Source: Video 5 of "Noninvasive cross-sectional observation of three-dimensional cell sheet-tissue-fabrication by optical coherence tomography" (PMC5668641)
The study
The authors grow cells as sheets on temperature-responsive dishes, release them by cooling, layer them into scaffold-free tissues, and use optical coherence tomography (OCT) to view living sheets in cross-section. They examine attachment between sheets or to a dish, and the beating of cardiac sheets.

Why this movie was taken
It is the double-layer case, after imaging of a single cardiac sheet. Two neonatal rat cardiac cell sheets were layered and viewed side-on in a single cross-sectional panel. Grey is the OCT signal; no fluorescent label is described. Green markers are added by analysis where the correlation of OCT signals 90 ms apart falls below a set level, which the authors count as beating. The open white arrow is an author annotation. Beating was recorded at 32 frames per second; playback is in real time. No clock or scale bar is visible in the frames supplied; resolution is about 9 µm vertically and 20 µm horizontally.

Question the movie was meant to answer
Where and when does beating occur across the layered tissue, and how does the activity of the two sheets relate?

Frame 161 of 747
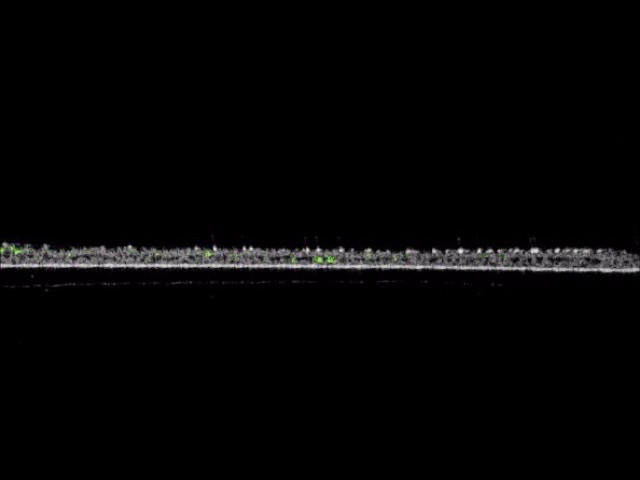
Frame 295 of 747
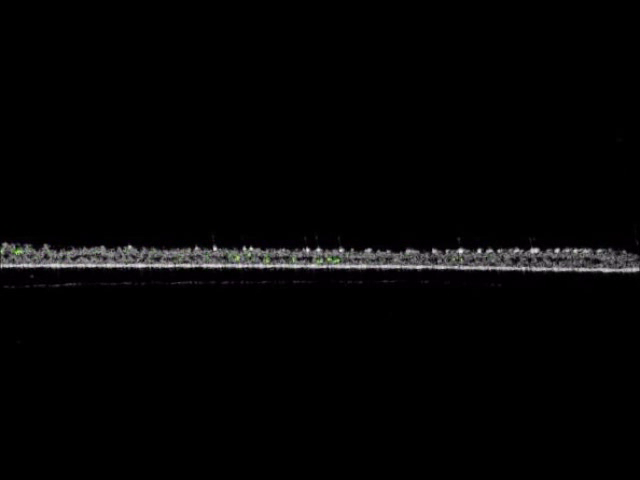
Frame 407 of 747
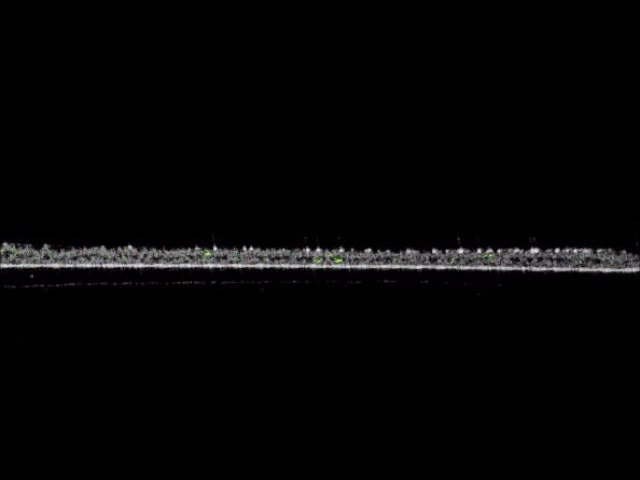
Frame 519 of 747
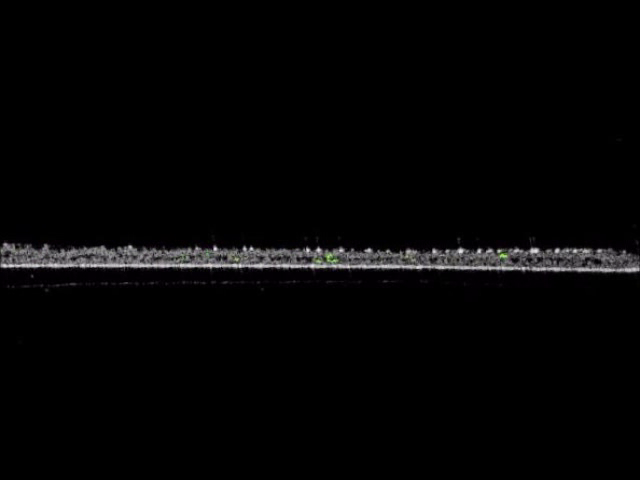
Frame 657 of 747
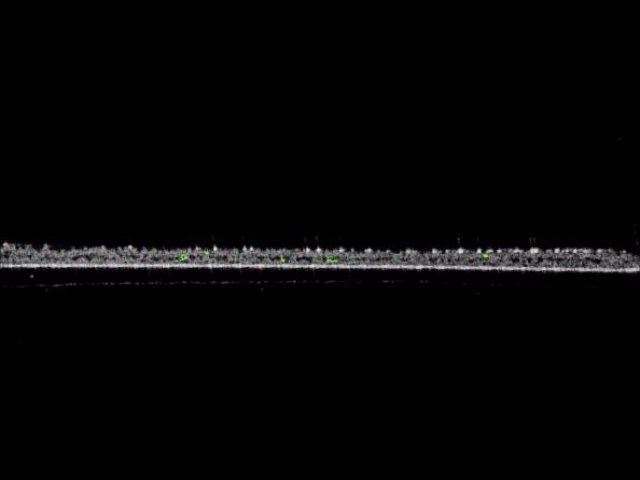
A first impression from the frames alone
The far edge moves in mid-cycle and breaks the simple 'farther is later within one beat' order. Seen: a cluster near the far edge is marked in frames 64, 150, 342, 533 and 619, when the near half is in mid-beat and the patch near 0.7 of the length is also marked. Sites nearer the arrow, at about 0.77-0.79, are marked later in the cycle (299, 405, 519, 597). The summary says the farthest sites mark just before the next beat; this edge cluster does not fit. Inference: either it is the previous beat's slow patch arriving more than one cycle late, or excitation or pulling enters the plane from the far side, perhaps around the sheet, and two fronts meet near three-quarters of the length. Free-edge recoil is a third option. These predict opposite directions of travel between the two sites.

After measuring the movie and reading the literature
Far-end beat runs backward toward main beat
In one side-on movie of a two-layer rat heart-cell sheet, motion spreads outward from the marked site as the authors say, but in the last fifth of the view it runs the other way in 25 of 27 beats, so two motion fronts appear to meet about four-fifths of the way along.

Two stacked neonatal rat heart-cell sheets beat steadily in this cross-section, every 27.5 frames for 27 cycles. The authors mark where beating seems to start and say it is transmitted from there. That holds for most of the tissue: motion starts near the arrow and spreads both ways, and to the right the delay grows until, about four-fifths along, the tissue lags by more than one whole beat.

What is missing or unfavourable comes first. No en face map or voltage record exists, so cause cannot be tested. The lower part of the tissue alone shows no reliable reversal, 14 of 27 beats, so I do not claim that both sheets carry it. The movie is a single case.

The patch the first reader noticed is real. It lies at 0.93-0.96 of the length, is marked in 21 beats at a stable phase, and is not border noise, since no marks occur beyond it. Its rhythm matches the near half within about 0.4%, with a slow drift in lag.

Marker order cannot give direction, because a patch half a cycle ahead could be a cycle or more behind. I therefore measured frame-to-frame motion in the tissue between the sites. It runs forward between x = 350 and 515 in 27 of 27 beats and backward between 520 and 580 in 25 of 27; beyond 605 it runs outward in 21 of 27. Background above and below the tissue gives 12 and 11 of 27, as chance would. Discarding every pixel that was ever green leaves 22 of 27 backward, though this variant recovers the known forward wave poorly. A late forward-moving front needs the opposite sign and is largely excluded.

Could the zone simply be pulled from both ends? With equal numbers of free parameters and held-out beats, a delayed waveform from one end beat a blend of both ends in 12 of 12 columns, although neighbouring columns are not independent. Viscoelastic lag is not ruled out. I favour meeting fronts at about 0.7. An out-of-plane route from one pacemaker, or an entrained second focus, are both inferences.

Video 4, a single sheet, shows one uninterrupted wave; Video 3 could not be tested. The source paper reports nothing of this, and no figure shows Video 5. The group's later OCT paper describes transmission and synchrony in the passages read. Multiple sites, uneven delay and merging fronts are known in excitable monolayers. What is left as new is one OCT example in a layered sheet, which qualifies the word 'synchronous'.

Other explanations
1. Earlier beat's slow front arriving more than one cycle late, still travelling forward. FOR: the forward front already lags over one cycle by x = 500. AGAINST: backward sign in 25/27 beats at x = 520-580, sampled at every pixel, so spatial aliasing is implausible. About 0.08.

2. Passive pulling or free-edge recoil, or a changing contraction/relaxation mix. FOR: weak motion in this zone, broad waveforms, peak jumping between x = 534 and 542, no reversal in the lower band. AGAINST: a blend of the two ends predicts held-out beats poorly at x = 540-570 (R2 -0.08 to 0.05; signed -0.06 to 0.16) while a delayed waveform reaches 0.41-0.56. A viscoelastic lag, or a gradual change in contraction/relaxation mix, is not excluded. About 0.15.

3. Independent second pacemaker. FOR: same V; lag drifts by about 0.1 cycle. AGAINST: 1:1 over 27 cycles needs near-identical rate or entrainment. A sub-case of the two-front reading, about 0.15 within it.

4. Compression, marker or scan artefact. FOR: beat-locked, blocky energy in background below the dish (53% of columns). AGAINST: background shows no consistent direction at x = 520-580 (11/27, 12/27). About 0.07.

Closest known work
NEAREST OPENED: PMC5343287 (passages read). Same group, same OCT method and 0.09 s correlation marker, layered human iPS cardiac sheets. Reports synchronous beats, transmission, and occasional failure to pass to upper sheets just after layering. Passages read contain no reversed or meeting fronts; conduction velocity is named as work to come. Its supplementary movies were not seen.

PMC4452796 (passages read): neonatal rat monolayers with uneven activation delay (0.15-0.66 s/cm), re-entry and multiple activation sites. Same kind of behaviour; 2-D, single layer, faster.

PMC6062105 (passages read): wavefront merging and collision around obstacles in engineered excitable monolayers, about 20 cm/s. Same principle; not cardiac sheets, not OCT.

PMC5668641 (source, read). PMC5554264 and PMC7511828 appeared in searches, not opened.

LEFT AS NEW: one OCT example, in a layered cardiac sheet, of a rate-locked reversed motion front in part of a section described as synchronous and spreading from one site.

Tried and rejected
Dynamic masking of green pixels inverts phase where marks are frequent, because it removes the motion itself; replaced by a static ever-green mask. The static mask still recovers the forward wave poorly, so the forward front rests on markers and unmasked energy.

Unwrapped slope fits on green-free data were spoiled by gaps; replaced by a gradient needing no unwrapping, with single-beat counts.

Counting whole-beat delays by correlating site timing with earlier onsets was inconclusive at 2-frame sampling.

A first blend-versus-delay comparison was not cross-validated and favoured the blend near x = 578-594; the held-out version with a delay from either end favoured delay in 12/12 columns.

Green-free control in Video 4 failed since nearly all tissue is marked. Claim about both sheets dropped.

